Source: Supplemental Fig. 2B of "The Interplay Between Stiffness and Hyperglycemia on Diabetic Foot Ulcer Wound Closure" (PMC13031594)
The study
The authors model a foot ulcer in 2D with adult human dermal fibroblasts on fibronectin-coated PDMS of normal (about 57 kPa) or diabetic (about 90 kPa) plantar skin stiffness, in normal (about 5.5 mM) or diabetic (11.1 mM) glucose. Lifting a 1 mm round PDMS mask from the confluent layer leaves a circular cell-free gap.

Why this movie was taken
It is one of four tracking movies, one representative wound per condition. By panel order this is probably normal stiffness with diabetic glucose, but no label confirms it. Grey spots are nuclei stained with the live DNA dye SPY595-DNA; cell bodies are not shown. Circles and lines are nuclei and migration tracks detected with TrackMate, coloured by track mean speed. The view is a single circular field, black outside. Images were taken every 10 min for 48 h, 10x objective; clock in hours. The bar is unlabelled; the matching figure gives 500 µm.

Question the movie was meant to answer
How do individual fibroblasts move after the gap is made, in which directions and at what speeds, and does this vary with place or time?

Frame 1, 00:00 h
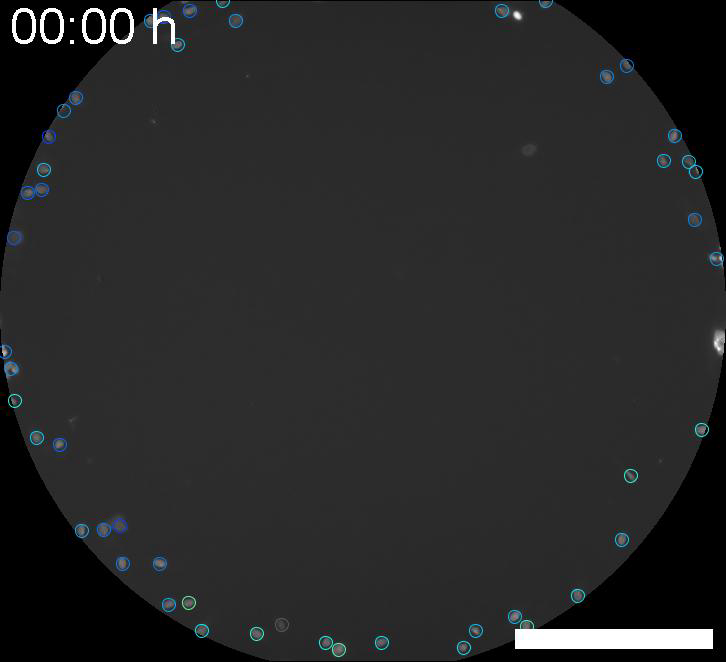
Adult dermal fibroblasts line a cell-free, fibronectin-coated gap that they are about to repopulate. In a healing dermis, these mesenchymal cells crawl into the wound and lay down and contract matrix. In general, Rac- and Arp2/3-driven actin pushes out a lamellipodium, integrins grip fibronectin, and myosin II pulls the body and nucleus forward. Lifting a mask should crush few cells, so the main cue is probably open space: contact inhibition is lost on one side. Fibroblasts are only loosely coupled, so they may advance as individuals rather than as a sheet. The experiment asks whether substrate stiffness and glucose change their speed and direction; here the condition is probably normal stiffness with high glucose.

At time zero the system is poised. Nearly fifty tracked nuclei sit at the rim, one to a few deep, and the centre holds none. Their spacing is uneven, with a cluster at the lower left and sparse stretches elsewhere, so local supply of cells differs. The few very bright, untracked bodies are possibly condensed nuclei of dying cells or debris. No movement can be seen yet: the circle colours give each track's mean speed, and already suggest that cells along the lower rim will average faster than those at the upper left.

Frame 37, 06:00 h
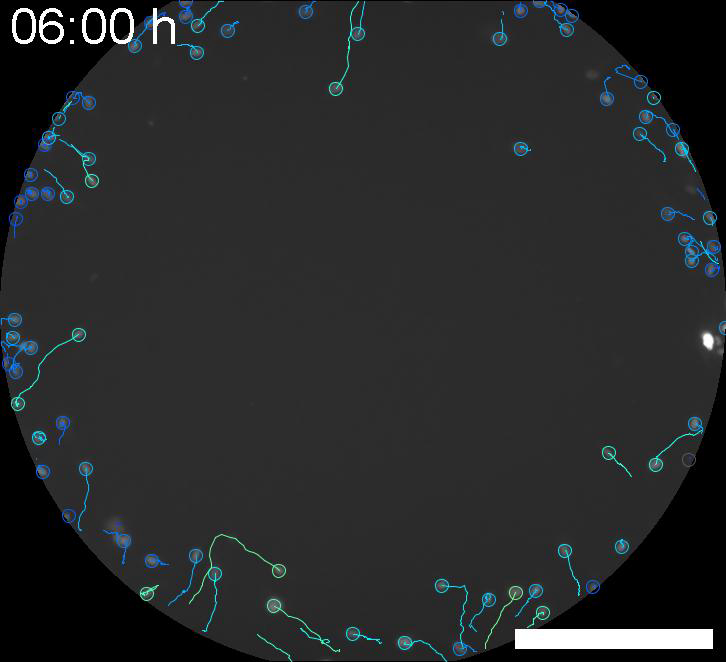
The fibroblasts have begun repopulating the gap, mostly as individuals. Little moved in the first hour, probably while freed cells re-spread and polarised, but then a minority ran inward, including cells from the left, lower-left and top. The farthest are some 140 µm along, roughly 25–35 µm/h (scale from the roughly 1 mm gap, which makes the bar about 300 µm). Their fairly straight paths suggest one stable Rac-driven front, whereas slow neighbours jitter or loop, probably because cell contacts keep protrusions short-lived. With open space ahead of both, cell state and local contacts seem to matter too.

Open space biases direction without dictating it: a lower-left runner advanced for about four hours, then turned back down and across, and one lower-rim cell left outward. Many more nuclei now line the rim, mainly by entry from the surrounding layer; division cannot be excluded. The top runner shows that speed is not simply a lower-rim trait. One lone nucleus, already inside the gap but untracked at time zero, has hardly moved; it may be poorly spread.

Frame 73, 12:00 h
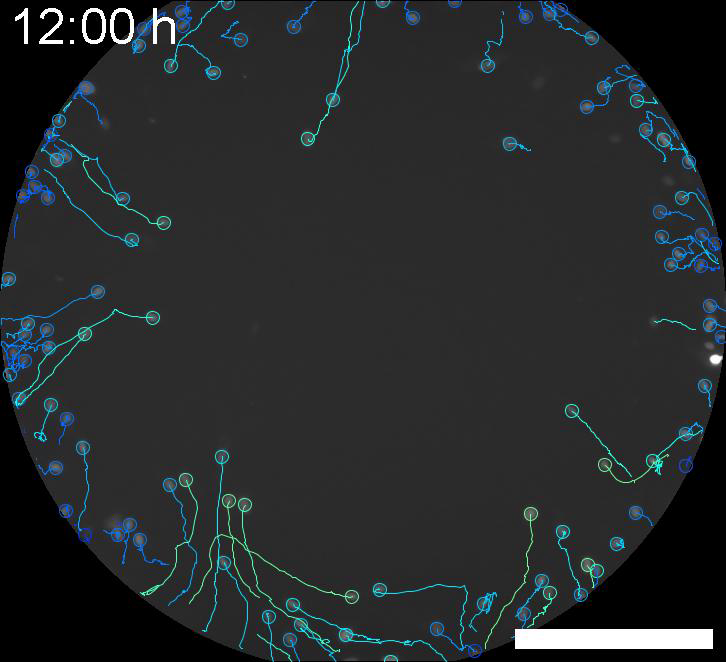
The fibroblasts keep invading as loose streams rather than a closing sheet, and a few are now nearly halfway to the empty centre. The strongest stream leaves the lower-left rim, where several cells run side by side; its leader covers roughly 175 µm in six hours (about 30 µm/h). Cells can also travel closely together: two lower-rim nuclei that met near 4 h and overlapped as one bright spot came apart at 06:20, then advanced as a pair. They were two cells before they overlapped, so this is not a division.

Migration is intermittent. The left runner surged, stalled for about three hours, then resumed; a cell circling at the left rim began heading inward near the end. The slow state is therefore reversible, probably as Rac-driven protrusion stabilises. Contacts alone cannot explain it, since the isolated inner nucleus still barely moves.

At the top and left, second cells follow close to a predecessor's path, perhaps guided by deposited matrix or simply by the same open space. Others slide along the rim, and the right-hand cluster mostly jitters, so entry remains patchy.

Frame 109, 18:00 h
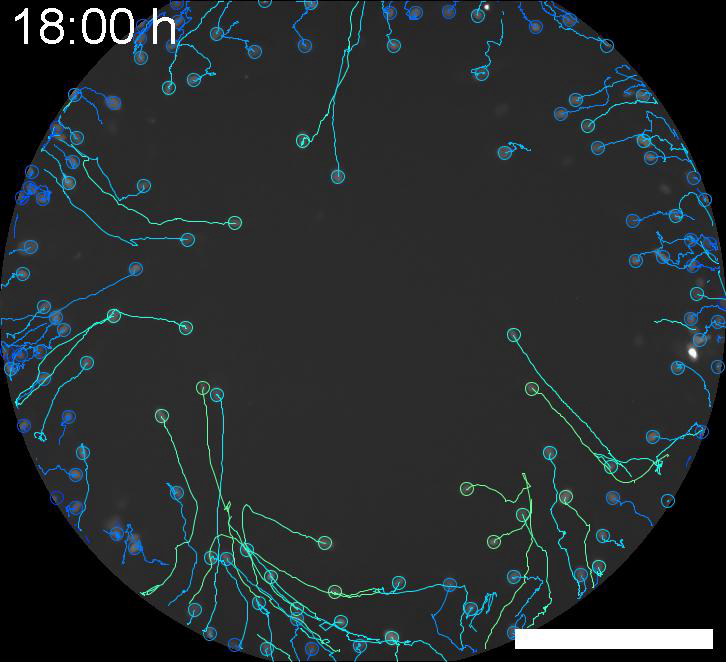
The fibroblasts now divide inside the gap as well as crawl into it. At the lower right, a fast runner stopped near 13:20, and by 14 h its DNA had condensed and parted into two compact bodies. The daughters then separated and moved sideways. A lower-left leader divided at 13 h: one daughter ran inward, averaging about 36 µm/h, while the other drifted back. Near the lower rim a third nucleus brightened at 15 h and was two by 16 h. Known mitotic rounding dismantles most adhesions and the lamellipodium, so daughters probably must repolarise, and direction is not reliably inherited.

Leadership is also temporary. The top leader has stayed put since 12 h while its follower overtook it, so a shared path does not fix the end point. The lower-right pair still runs fairly straight at about 25 µm/h, but the cell behind stalled.

Along the lower rim, two nuclei met near 14 h and then separated, suggesting contact inhibition of locomotion, although passing with swapped track identities would look similar. Some upper-right cells have now begun entering.

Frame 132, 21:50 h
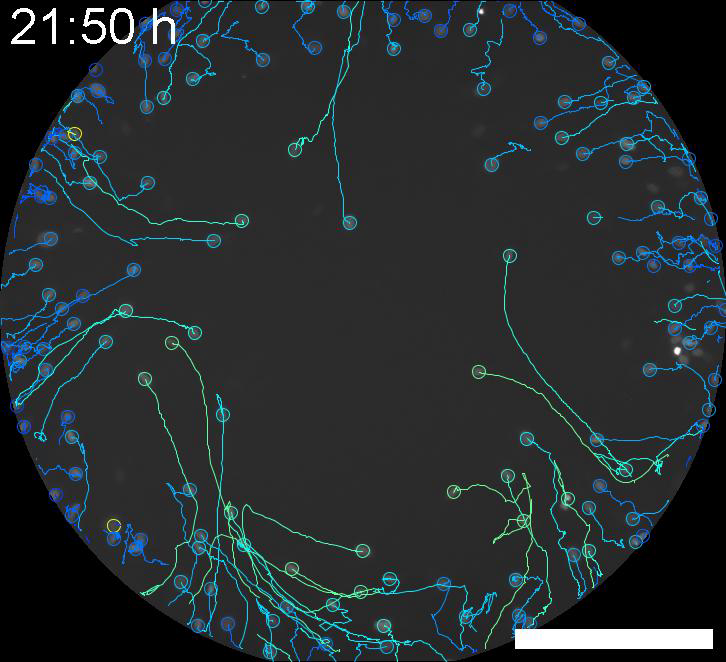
The fibroblasts keep invading, but the leaders now turn away from straight inward paths, so advance no longer means heading for the centre. The lower-right pair splits: one curves up along the open middle at about 30 µm/h, while its partner veers sideways at just over 20. Two lower-left leaders bend toward the left rim, and the cell beside one has reversed. With empty substrate around them, these cells probably follow internal polarity, with lateral protrusions reorienting the front, rather than a signal from the centre.

Right-side cells, mostly jittering before, now enter, one at just over 20 µm/h, and the lone inner nucleus has begun drifting inward. Slow starters are therefore delayed, not incapable.

At the lower right, a runner's DNA brightened and compacted from about 20 h, and by 20:50 two compact bodies lay in its place, most likely sister chromatids parting in mitosis. From its turning point to 21:50 the pair slid about 60 µm backward along the runner's path. Mitotic cells stay tethered by retraction fibres in other cell types (PMC7614879), so recoil along such a tether is possible, though none is visible here.

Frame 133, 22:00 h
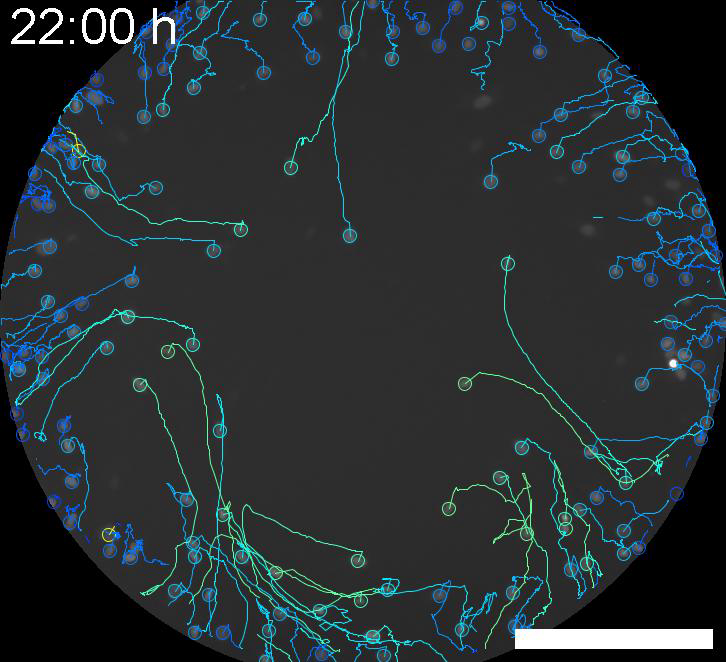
The fibroblasts did not all turn at once: nearly every nucleus, and the bright debris, jumped the same way by about 18–20 µm, so the field shifted and the new hooks in the tracks are not migration. Relative to that common shift, several cells still moved roughly 7–13 µm, including the leader veering sideways, which kept its heading. Over ten minutes that would be about 40–80 µm/h, above their earlier 20–35 µm/h, so possibly imaging paused longer than the clock says; true speeds here are uncertain.

The daughters of the lower-right mitosis still lie close together, as two similar nuclei about 18 µm apart, and have probably only begun to re-spread. The centre remains empty, and no leader has changed course in a way that can be told apart from the shift.

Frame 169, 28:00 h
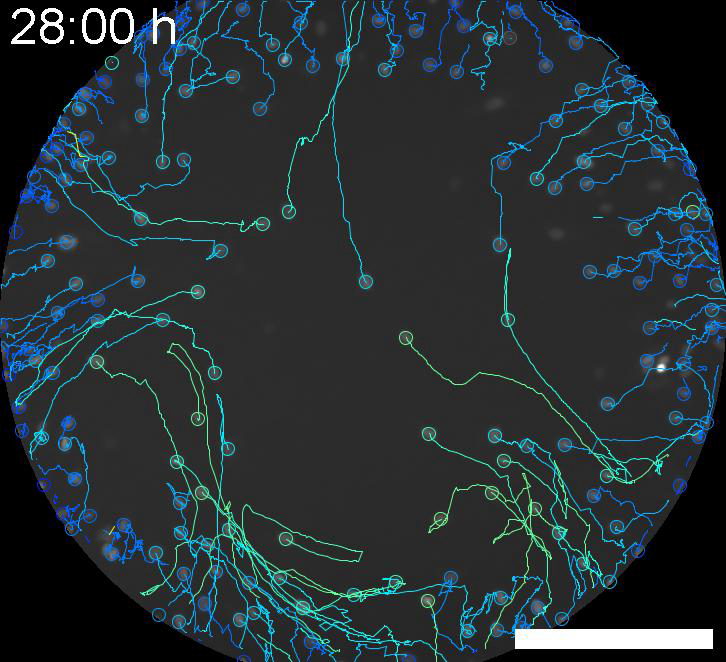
Two leading fibroblasts now reach the middle of the gap, while several others reverse, so net closure lags behind how much the cells move. The top leader and the cell that had veered sideways, which turned again near 24 h, now lie roughly 60–70 µm from the centre.

The right-hand leader slowed, flipped near 24 h and ran back along its own path, reaching roughly 50 µm/h in the last hour. A cell descending from the upper right, the once-stationary inner one, was then about 85 µm away between nuclei. Long fibroblasts could touch at that distance, so contact inhibition is possible, but that cell kept coming and cell bodies are unseen. A lower-left leader also doubled back from about 23:30, retreating some 100 µm, too far to be the field shift, while the already reversed cell beside it only crept rimward; spontaneous polarity reversal fits equally well.

A lower-right cell did the opposite, retreating until about 24:30, then running inward at about 45 µm/h. The two daughters of the recent lower-right division had moved about 40 µm apart by 23 h, so they travel separately.

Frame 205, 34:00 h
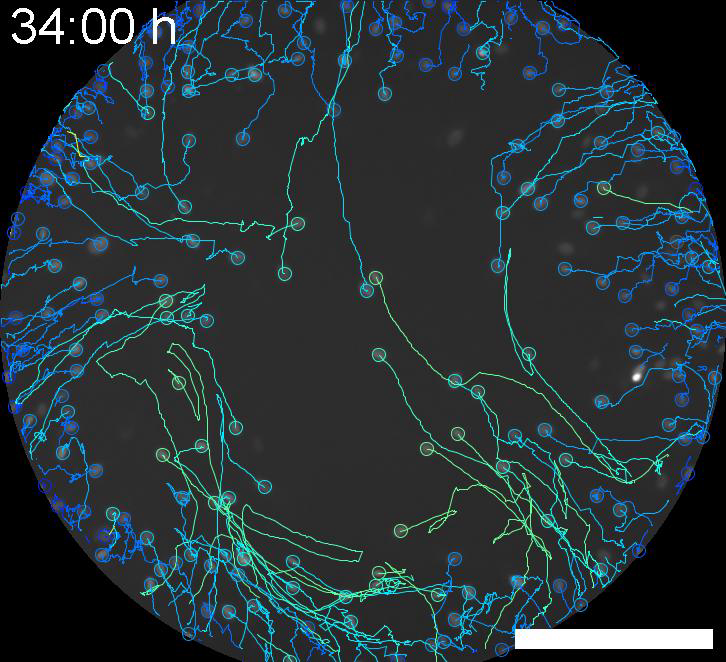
Fibroblasts from opposite rims now meet in the middle of the gap. The top leader has barely moved in six hours, while the once-sideways cell came up at about 17 µm/h, drew within about 25 µm by 33 h and kept going past it. At upper left, a cell from the left rim and one from the top lingered some 25–30 µm apart from about 29 to 32 h, then crossed paths, each moving on. Nuclei this close make contact between long fibroblasts likely; contact may have slowed them but did not repel them, which weakens contact inhibition as the steering rule.

Reversals are themselves reversible: the right-hand leader retreated until about 31 h, then edged back inward, and a leader that had veered to the left rim came inward again. Spontaneous repolarisation fits both.

The lower-right stream now supplies most of the net advance, its foremost cell covering about 140 µm. Near the lower rim, two separate nuclei brightened close to 31 h and each was a touching pair by 31:30, most likely two divisions.

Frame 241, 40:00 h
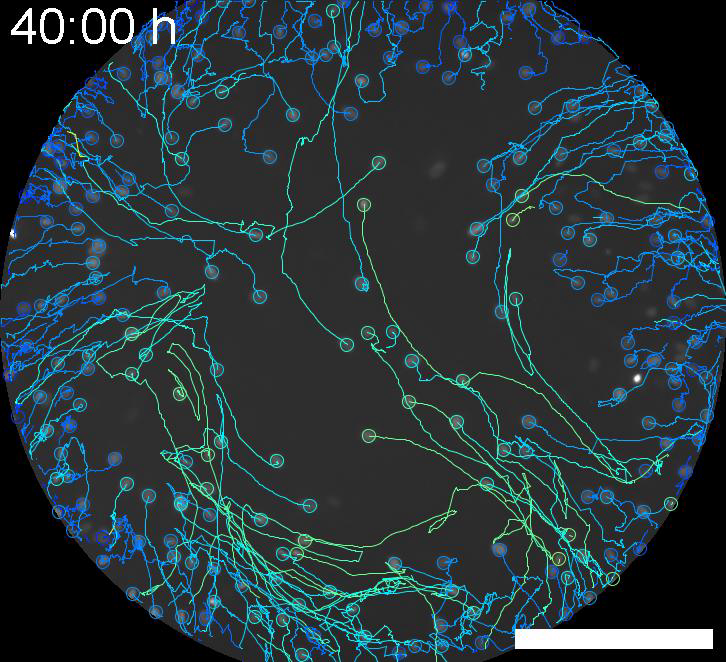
The fibroblasts now populate the middle from several sides and by division, but still as scattered individuals. The lower-right stream's foremost cell slowed after 34 h, its DNA brightened near 36 h, and by 38 h two close nuclei had replaced it; by 40 h they are about 38 µm apart. At lower left, one nucleus brightened near 34:40 and was paired by 35:30, and at the left two brightened at 36 h and were pairs by 37 h. Mitosis is the likeliest reading, so proliferation probably now adds cells where they have settled.

Movement stays individual. Two cells that crossed at upper left each covered about 145–150 µm across the middle, keeping their headings, while the top leader has barely moved for twelve hours despite open space and passing cells. Three cells at the left turned rimward over the same hours, perhaps through neighbour contact or repolarisation. The right-hand leader again heads inward. Large nucleus-free bays remain, so repopulation is incomplete, although unseen cell bodies may span part of them.

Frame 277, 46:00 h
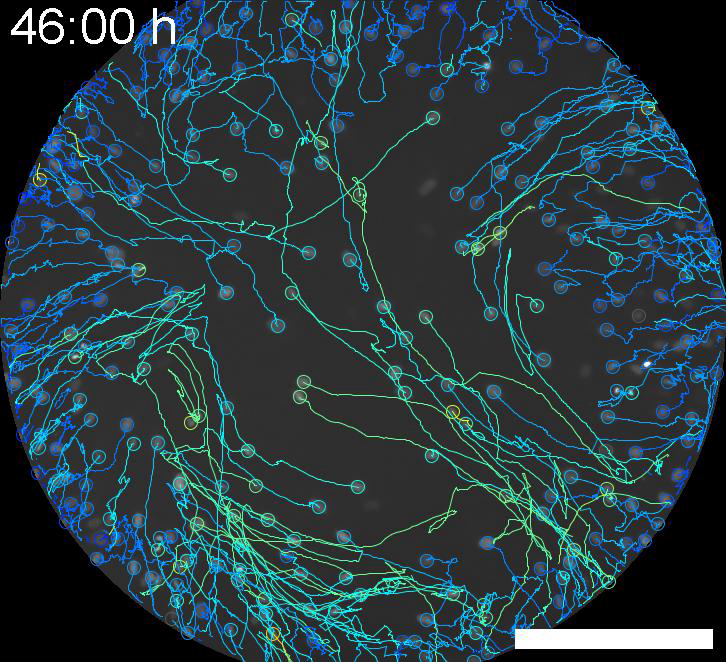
The fibroblasts are filling the middle by both migration and division, but still not as a front. Between the centre and the top rim, a long-distance migrant, the once-sideways leader, was replaced by two touching nuclei at 41 h, about 21 µm apart by 43 h, most likely by mitosis. At lower left a nucleus condensed after 41 h and split by 41:40; one daughter then crawled some 60 µm inward while the other drifted rimward. On the right, a nucleus brightened at 43–44 h and was replaced by an extra pair by 45 h, and at the left and lower left more split between 45 and 46 h. Newly split tracks look fast partly because their mean speed covers few frames.

Two cells of the lower-right stream ran into the lower-left bay at about 30–33 µm/h until 43 h, then slowed as they converged to about 23 µm, perhaps through contact.

Direction stays mixed: one daughter of the earlier central pair moved about 130 µm leftward, while the long-stalled top leader drifted back about 40 µm. Large bays persist, so nuclear repopulation remains incomplete at 46 h.

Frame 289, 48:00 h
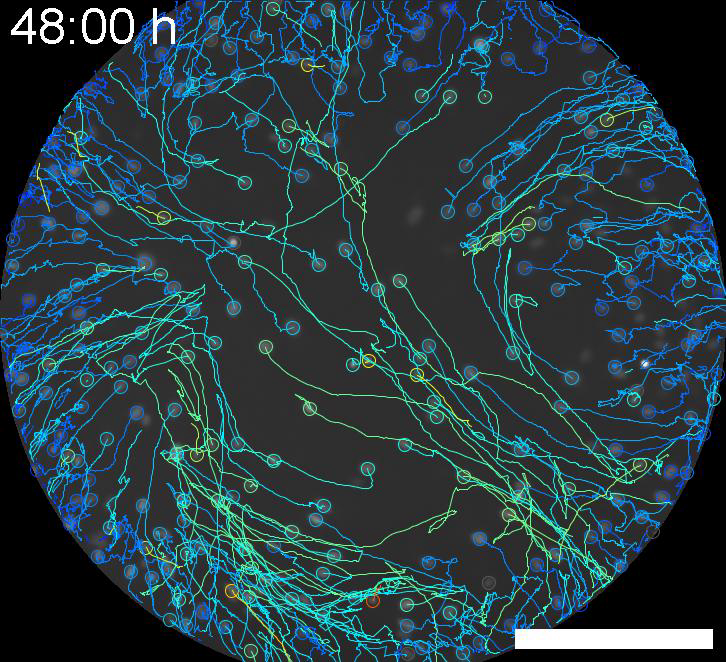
The fibroblasts end the movie still exploring and dividing in the gap. The two cells that had converged in the lower-left bay separated to about 115 µm: one kept its heading at roughly 40 µm/h, while the other backtracked. Contact inhibition with only one partner repolarising would fit, so contact may steer some encounters, though spontaneous reversal remains possible.

Near the centre, a nucleus travelled inward until about 47 h, brightened, and by 48 h two lay about 25 µm apart, most likely daughters of another mitosis. Stream cells around it still ran across the middle at about 30–40 µm/h, but at least one ran back toward the lower right, right-hand cells turned back toward their rim, and one migrant from the left continued toward the upper-right rim.

Over 48 h, motion was individual, intermittent and deepest along the lower-right stream; open space favoured entry without fixing direction. Nucleus-free bays remain, so repopulation is incomplete, and this wound alone cannot separate stiffness from glucose effects.

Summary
Dermal fibroblasts repopulated the gap as individuals and loose streams, not as a closing sheet. Nearly fifty tracked nuclei lined the rim at 0 h, and a minority had run inward by 6 h. Streams from the lower-left and lower-right rim carried much of the invasion, their runners often at 25–45 µm/h (scale from the roughly 1 mm gap, so the bar is about 300 µm). Leaders reached the middle by 28 h, and cells from opposite rims met there by 34 h. From 13 h, paired nuclei replacing single bright ones indicate probable divisions inside the gap. By 48 h nuclei were scattered throughout, but bays remained.

In general, each fibroblast moves by Rac-driven protrusion, integrin grip and myosin contraction. Loss of contact on one side probably biased entry inward. Away from the rim, cells stalled, turned and reversed, so internal polarity and occasional contacts probably steered them more than a signal from the centre. Cell bodies, Rac and matrix were not imaged.

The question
This movie answers the question partly. Fibroblasts mostly entered inward (0, 6 and 12 h), then veered, reversed and crossed the middle (28 to 48 h). Runners made about 25–45 µm/h, while the median nucleus moved only about 6 µm in an hour. Place mattered modestly: track means averaged 8–9 µm/h along the lower rim against 6–7 at the top, upper right and right, and the deepest entries came from the lower right. Time mattered within cells, which switched between running and stalling. Across all nuclei the median stayed near 6 µm/h throughout; nuclei well inside the gap fell from about 13 µm/h at 6–12 h to 7–8 after 18 h, probably as slower cells joined the first runners. These rates are approximate, because crowded rim tracks are hard to follow. The common field shift at 22 h adds false hooks and uncertain speeds. One wound cannot separate stiffness from glucose.

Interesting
1. Fibroblasts exchange running and stalled states. The top cell stalled at 12–18 h was overtaken, but later travelled some 300 µm to the middle by 40 h; its overtaker, the "top leader" of my later notes, stalled from 28 h. I am fairly sure, barring swapped identities. Rac and cell-cycle reporters could show what sets the state.

2. Successive fibroblasts reuse corridors, especially at lower left and lower right (40 and 48 h). They may follow deposited matrix, or simply share a crowded source and open space. The overlap is clear, the cause uncertain. Imaging labelled fibronectin, erasing trails and comparing with simulated independent walkers would test it.

3. Migrants probably divide far from the rim, and daughters often part in different directions (13, 14, 38, 41 and 48 h). Mitosis may reset polarity and spread cells locally, although in other cells daughters re-spread along retraction fibres into the mother's footprint (PMC7614879). Division is likely, resetting less certain. Histone and membrane labels, with mitosis blocked, would test both and measure proliferation's share.

